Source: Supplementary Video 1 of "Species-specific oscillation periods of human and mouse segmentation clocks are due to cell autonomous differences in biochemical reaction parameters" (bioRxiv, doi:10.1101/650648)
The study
The authors turn mouse embryonic stem cells and human induced pluripotent stem cells into presomitic mesoderm (PSM)-like cells in culture. They use them to study the segmentation clock, the oscillatory gene expression that times body segment formation in embryos, in the same cell type from two species under similar conditions.

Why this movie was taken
It is part of the basic description of the induced PSM. Cells carry a HES7 promoter-luciferase reporter; HES7 is the core gene of the clock. The signal is bioluminescence (D-luciferin in the medium), shown in false colour; no colour key is given, but warmer colours presumably mean stronger signal. Left panel: mouse PSM; right panel: human PSM. No NOTCH inhibitor or genetic change to HES7 is mentioned for this movie. The shared clock runs from 00:00 to 23:40, apparently hours:minutes, with about 72 distinct images, so probably one every 20 min. No scale bar is visible in the frames seen.

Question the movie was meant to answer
How does HES7 reporter activity behave over time and space in mouse and human PSM-like cells, and how do the two compare?

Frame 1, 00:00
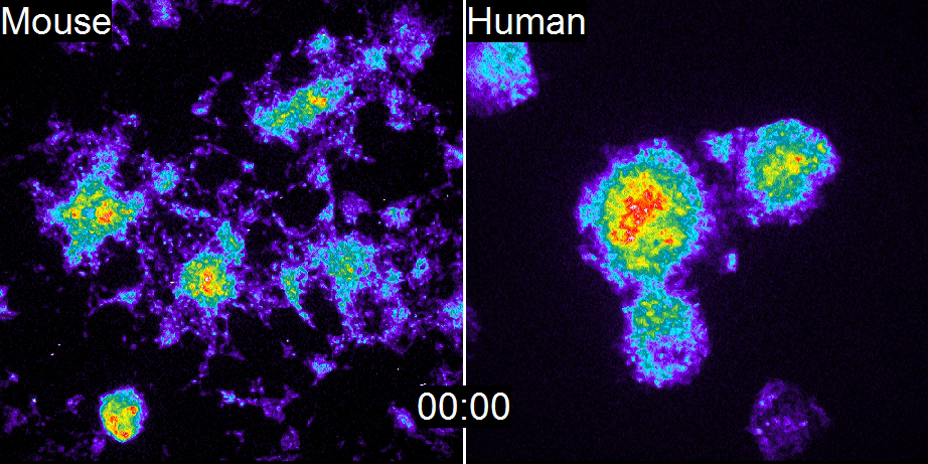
These are pluripotent stem cells pushed toward presomitic mesoderm, the tissue that buds off the body segments, mouse and human side by side. In embryos, the clock in each PSM cell is built around HES7, a transcriptional repressor that shuts off its own promoter. Transcription, splicing, translation and nuclear entry delay that repression, and HES7 protein and mRNA decay quickly, so the promoter is released and fires again. WNT and FGF sustain expression, while Delta-NOTCH signalling helps neighbours keep step. Mouse segments form about every 2 to 2.5 h, human ones probably every 4 to 6 h; the movie can show whether cells cultured in groups outside an embryo keep such rhythms.

Luciferase reports recent HES7 promoter activity, lagging slightly because the enzyme must be made and then cleared. At the start, both species are already expressing it, which fits PSM-like identity. The mouse cells form dense clusters linked by thin, dimmer strands, whereas the human cells sit in compact, rounded colonies, the largest glowing most strongly in its interior. Colonies differ in level: one human colony is barely active while another is near its maximum. That could mean different clock phases, different differentiation efficiency, or simply thicker cell layers adding up light. One frame cannot separate these; repeated rise and fall within the same colony would.

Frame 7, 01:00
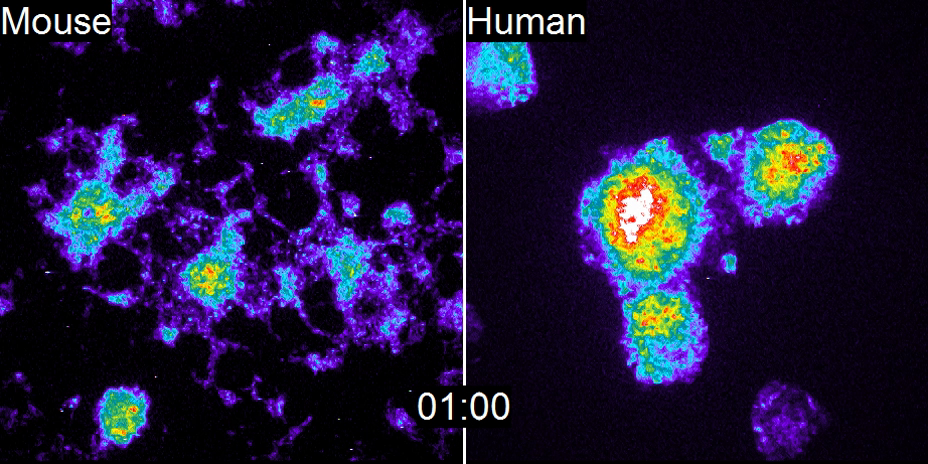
The two species are moving through HES7 expression in different directions. Mouse cells switch from activation to decline within the hour: reporter output rises slightly to about 00:20 in several clusters, then falls, and the separate rounded cluster dims too. HES7 protein has probably accumulated enough to repress its promoter. The rapid drop also requires luciferase mRNA and protein to be cleared quickly. Human cells are still activating: the large colony's interior brightens, and its two neighbours and the partly visible colony rise with it.

The human colony outlines barely change over the hour, so a change in thickness is unlikely to explain this rise. Because these colonies climb together, their different levels now look less like different clock phases and more like differences in thickness or differentiation. The faint colony stays low but also brightens slightly, so it may be in step with the others while few of its cells became PSM. Mouse clusters separated by gaps also turn down at similar times, possibly because they share a timing of induction or medium change. One turn fits a clock, but does not yet show a cycle.

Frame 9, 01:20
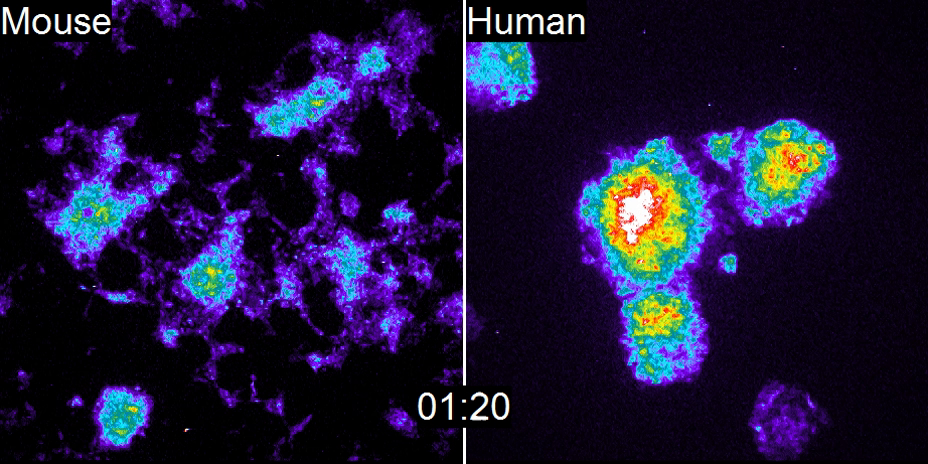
Mouse cells are now well into the off phase of HES7 expression: promoter firing has probably been largely repressed, and the luciferase left over is being cleared faster than it is replaced. In only 20 min, the hot centres of the dense clusters fade while the clusters keep their outlines, so this is a loss of reporter rather than cells dispersing. The thin strands and small outlying groups dim too. Sparse and crowded cells are therefore falling together, which argues against a decline peculiar to dense, possibly nutrient-limited cores. A culture-wide fall in luciferin or metabolism could still look like this; only a renewed rise would exclude it.

Human colonies have nearly stopped climbing. The large colony's interior and its two neighbours hold about the same level, suggesting that luciferase synthesis and loss are close to balance near a peak. The brightest core sits at the top of the display scale, however, so a further rise there could be hidden.

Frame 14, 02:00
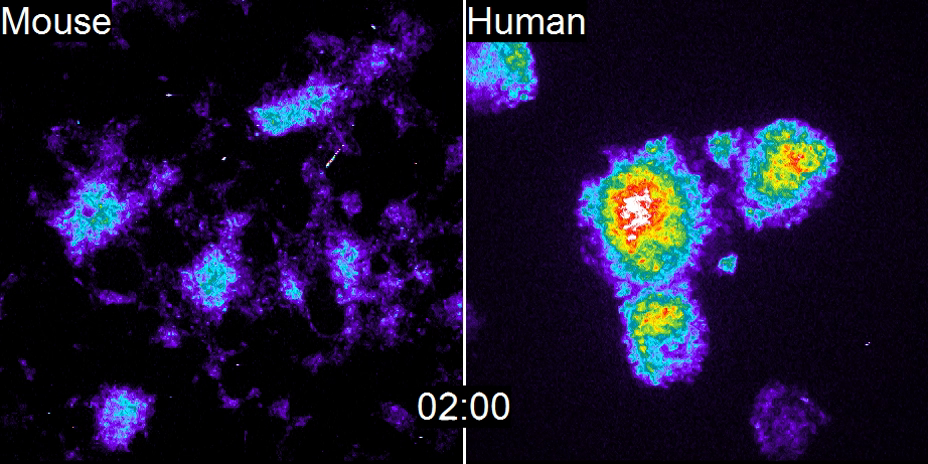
Mouse cells are nearing the low point of HES7 expression, but not all at the same moment. Most of the fall comes by 01:40. After that, the elongated cluster and the cores of the central clusters level off, the elongated one perhaps recovering slightly, while the connecting strands, outlying groups and separate rounded cluster keep dimming. In the levelling cores, new luciferase synthesis probably matches its loss again, as would happen if HES7 protein has decayed enough to release the promoter. Small phase differences, perhaps from stronger Delta-NOTCH contact in crowded cells, could explain the mismatch; a slight focus change could also blur thin strands. About 1.5 h from peak to near-trough fits a cycle of roughly 2 to 3 h, but no clear second rise is visible yet.

Human cells have just passed their peak. The saturated core of the large colony shrinks and breaks up, and the hottest regions of both neighbours contract. This shallow, shared decline suggests that repression is beginning to overtake activation, more gradually than in mouse.

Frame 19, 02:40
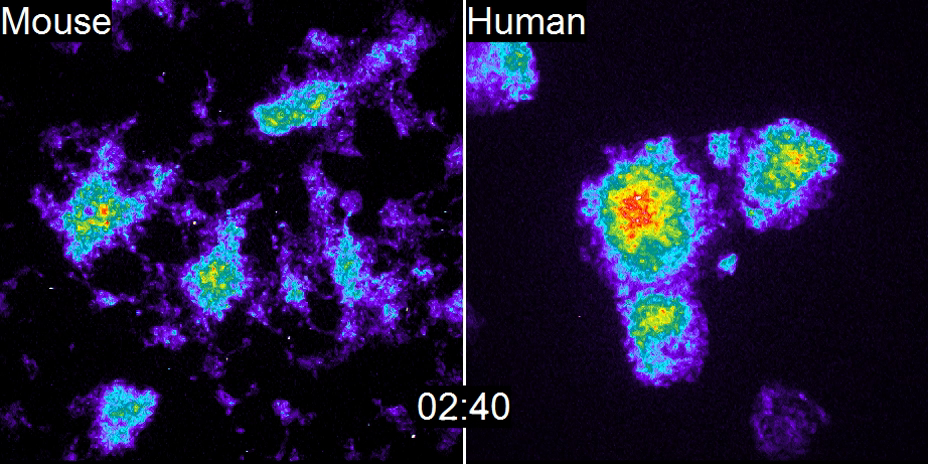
Mouse cells have switched HES7 back on, the renewed rise that earlier frames lacked. HES7 protein has probably decayed far enough to release its promoter, and new luciferase now outpaces its loss. The central clusters and elongated cluster brighten modestly by 02:20 and more strongly by 02:40; the separate rounded cluster, strands and outlying groups recover too. Running out of luciferin or failing metabolism therefore cannot explain the earlier fall. Recovery is not quite simultaneous: by 02:20 the core of the right-hand central cluster has made about three-quarters of its rise, but the cells on its flank only about a third, so sparser cells trail the core. Similar timing across gaps still suggests a shared starting phase, with local NOTCH coupling perhaps helping. Fall and recovery are consistent with a cycle of 2 to 3 h, but the second peak is not yet visible.

Human cells are moving the other way: the large colony loses its saturated core, both neighbours dim, and even the faint colony weakens while outlines hold. Repression is probably dominating there, but reporter output falls gradually, suggesting a slower cycle.

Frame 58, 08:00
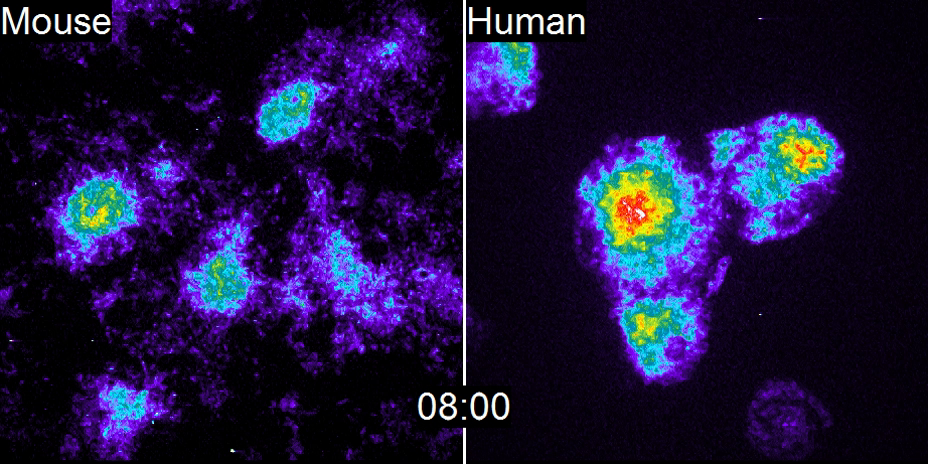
Both species now show repeated HES7 cycles. Mouse cells peak near 03:00, reach a trough near 04:20, peak again near 05:40, fall to a second trough near 07:00 and are close to their next peak by 08:00; with the first peak at 00:20, each cycle takes about 2 h 40 min. Human cells fall from their first peak to a trough near 04:40-05:00 and return to a broad peak at 07:20-08:00, 6 to 7 h after the first. The large human colony recovers strongly but not fully: its core only just reaches the top of the display scale, over about a twentieth of the earlier area. Human cells probably take longer to make HES7 and to clear it, so repression arrives and lifts later; slower HES7 degradation and longer intron delays have been measured in human PSM cells (PMC10321541), although reporter timing here cannot identify the slow step.

Sparse mouse cells keep lagging: cells beside the central clusters stay active around 06:00 as cores fade, while cores recover by 07:00-07:20, before their surroundings. The flank of the right-hand cluster trails its core by about 45 min. Activity thus appears to spread outward, either through NOTCH coupling or simply because cells differ in phase. Even the faint human colony cycles weakly in step with the others, low near 04:20 and higher again near 07:00, so it contains at least some working clock cells.

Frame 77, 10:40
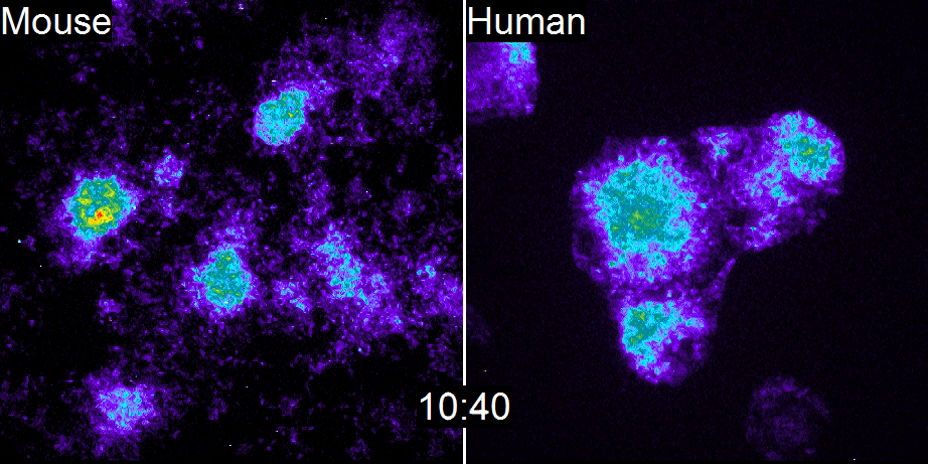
Mouse cells complete about one more HES7 cycle while human cells spend most of the same interval in a single repression phase. The mouse cores fade after about 08:00, bottom out between 09:00 and 09:40, and are high again by 10:40, so the period stays near 2 h 40 min. The brightest mouse cluster's core even slightly exceeds its earlier level, so its clock is not running down, although the clusters are also compacting, which stacks more cells into the core, and the active area as a whole shrinks.

The outward spread repeats in mouse. Cells flanking the right-hand central cluster stay active at 08:40-09:00 as its core fades, then the core restarts by 09:40 while its surroundings are nearly silent. The cores stay put, so activity moves rather than the cluster. Similar centre-to-edge waves occur in other PSM colonies grown from mouse ES cells, at about 167 min per cycle (PMC5869006). A stable phase gradient could produce this with or without NOTCH signals being relayed.

Human colonies all dim, probably because slow clearance of HES7 and its products stretches each phase. The two neighbours level off by 10:20-10:40 while the large colony is still falling, a first small phase difference. Dim cells now fill the gap between the large colony and its neighbour, perhaps allowing new contact-dependent coupling.

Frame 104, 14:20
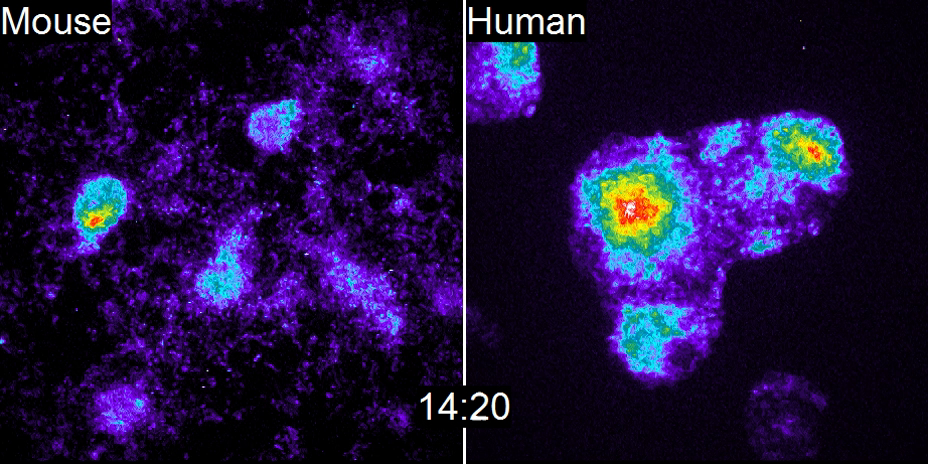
Mouse cells run about one more HES7 cycle while human cells leave repression and reach their third peak. Mouse reporter peaks near 11:00, falls to a trough near 12:00-12:40, peaks around 13:20-13:40 and is fading again by 14:20, so the period remains about 2 h 40 min. The outward spread is now clearest in the right-hand central cluster: its compact core at 12:20 becomes a ring around a dim centre by 13:00-13:20, then activity reaches the flanks as the core goes quiet. Core cells probably enter repression while their neighbours are still activating. The upper cluster has split: one side rises and falls with the clock while the rest stays nearly flat and then fades, suggesting local phase differences or some cells leaving the PSM state.

The large human colony reaches its trough near 11:00, brightens from about 11:20 and just saturates again at 13:40-14:20, keeping a period of a little over 6 h. The human colonies are drifting apart in phase: the lower neighbour crests first, near 12:20-13:00, the other near 13:20, and the large colony near 14:00. At the previous peak they were within about half an hour of each other. Contact between them has not brought them into step, so any coupling across the junctions is probably weak.

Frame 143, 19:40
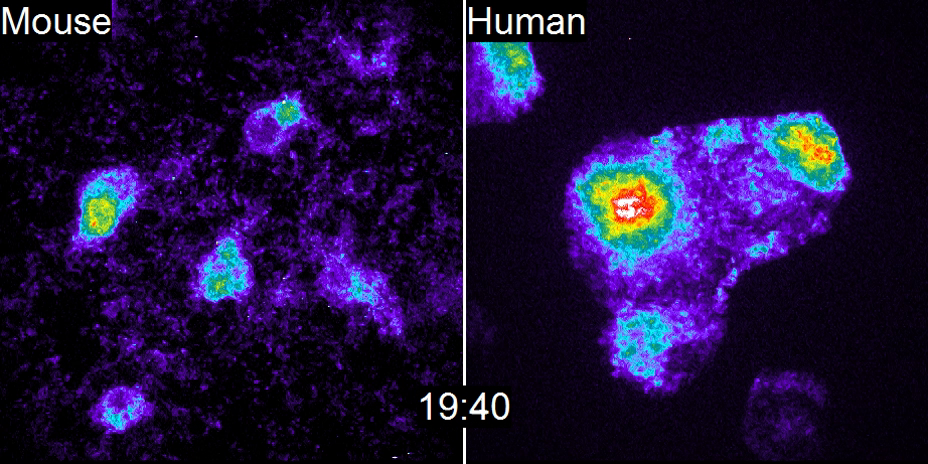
Most mouse cells complete two more HES7 cycles while the large human colony completes little more than one phase down and one up. Mouse output is low near 15:00-15:20, peaks near 16:40, reaches another trough near 18:00 and peaks again near 19:20. The cycle has therefore slowed slightly, from about 2 h 40 min to nearly 3 h. The right-hand cluster repeats its outward wave on both cycles: it forms a ring by 15:40-16:00 and again by 18:40, and each time activity then moves into the flank. This recurrence supports a stable phase gradient, though not its mechanism.

Mouse clusters are diverging, however. The upper cluster's split persists: one pole dims and brightens with each cycle without going silent, while the other lobe grows dimmer, so phase difference alone now looks insufficient and the dim cells may have left the PSM state. The brightest cluster dips less deeply than the central one.

The large human colony falls to a trough near 17:00 and rises to saturation by 19:20-19:40, still climbing slightly nearly 6 h after its last peak. Its upper neighbour turned earlier, near 16:00-16:20, and crests around 18:40-19:20, so the phase offset persists despite contact; the lower one now oscillates only weakly.

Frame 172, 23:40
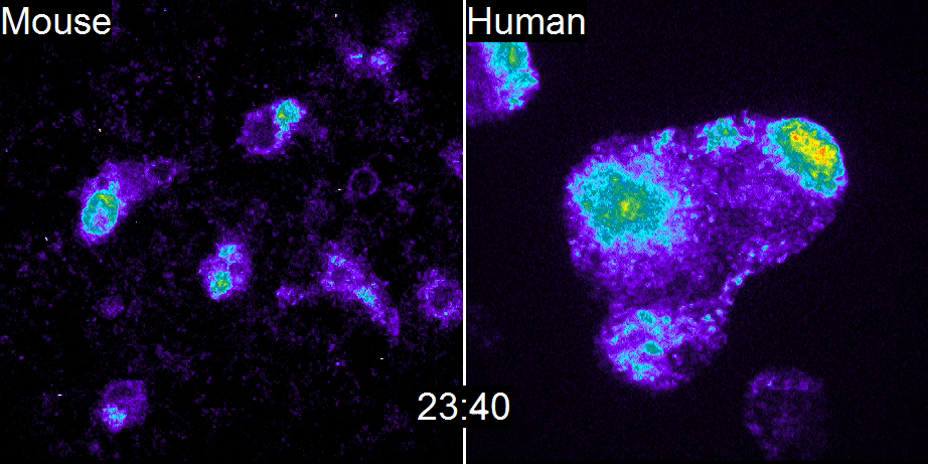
Mouse cells complete one more HES7 cycle while the large human colony spends most of the same time in decline, so the more than twofold difference in tempo lasts to the end. The central mouse cluster reaches a trough near 21:00, peaks around 22:20-22:40 and fades by 23:40, about 3 h after its last peak. The right-hand cluster repeats its outward wave, with a ring at 21:20-21:40 and activity in the flank by 22:20-22:40. Rhythm is becoming patchier, however. The central cluster's activity concentrates in two poles, which still dip and recover along with the dimmer cells between them; the upper cluster's pole barely cycles, and sparse cells recover weakly. Some cells are probably leaving the PSM state or drifting out of phase, as when peripheral cells in comparable mouse colonies turn somitic and the active foci shrink (PMC5869006); bright neighbours argue against luciferin depletion alone.

The large human colony peaks near 20:00-20:20 and is levelling into a trough by 23:20-23:40. Its upper neighbour bottoms out earlier, near 21:40-22:20, and is climbing by 23:00 while the large colony is still falling. Such opposite trends within joined tissue cannot come from a shared medium effect alone and suggest locally generated clocks about an hour apart, with coupling too weak to align them.

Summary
HES7 is a repressor of its own promoter: production delays hold repression back, and clearance of HES7 lifts it, so promoter activity oscillates. Both species showed this repeatedly through the luciferase reporter. Mouse cells peaked nine times between 00:20 and about 22:20, averaging about 2.7 h per cycle and slowing from roughly 2.6 h early to 2.9 h late. The large human colony peaked near 01:20, 07:40-08:00, 14:00 and 20:00-20:20, about 6.2 h per cycle, and was near a trough at 23:40. Even the faint human colony cycled weakly.

Mouse activity repeatedly spread from cluster cores to their surroundings. Later, mouse clusters compacted, sparse cells weakened, and the upper cluster's pole nearly stopped cycling. Human cells filled the gaps between colonies, yet joined colonies drifted to phases about an hour apart. Slower production and clearance of clock components probably lengthen the human cycle; slower HES7 degradation and longer intron delays have been measured in human PSM cells (PMC10321541), but this movie does not test them.

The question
The movie clearly answers the question of timing: HES7 reporter activity oscillates in both species, and the human cycle is about 2.3 times as long. The mouse peaks near 00:20, 03:00, 05:40, 08:20, 11:00, 13:40, 16:40, 19:20 and 22:20, against four human peaks, show it best. Published periods from the same kind of cells are 122 and 322 min (PMC10321541), so both run somewhat slower here at a similar ratio. It answers the question of space only partly. Mouse cells show recurring centre-to-edge waves (12:20-14:20, 18:00-19:40, 21:20-22:40), whereas human colonies mostly pulse in place with offset phases, apart from later activity on the large colony's flank facing the filled gap. Colony size and packing differ, so this may not be a species difference. Only a few colonies of each species are seen, the human core was strongly saturated at the first peak, and neither mechanism nor NOTCH dependence is tested. In the companion movie, a single mouse cell and a single human cell in sparse culture keep cycling about every 2.8 and 5.4 h, so the tempo does not require a colony.

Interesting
Mouse cores lead and their flanks follow by about 0.5 to 1 h, forming rings on several cycles. Similar waves in other mouse ES-derived PSM colonies run from an FGF-high centre to a Mesp2-expressing edge (PMC5869006), so a stable phase gradient is likely; relay through NOTCH is possible. I am confident of the pattern, not the cause. NOTCH inhibition damps the whole rhythm in such colonies (PMC5869006), so brief or local inhibition with single-cell reporters, and cells plated at different densities, would be better tests.

Mouse clusters become polarised: by 23:40 the upper cluster has a bright, barely cycling pole beside a dim lobe. Some cells may be leaving the PSM state while others retain it. I am confident of the asymmetry, less of its meaning. Staining for TBX6 and MESP2 or later somite markers would test it.

Human colonies become less synchronous after tissue joins them: the spread of peak times grows from under half an hour to about an hour, and after 22:20 one rises while its neighbour still falls. Coupling may be weak, or the bridging cells may be poor clock cells. I am moderately sure. Fusing colonies at known phases and measuring phase shifts would test this.

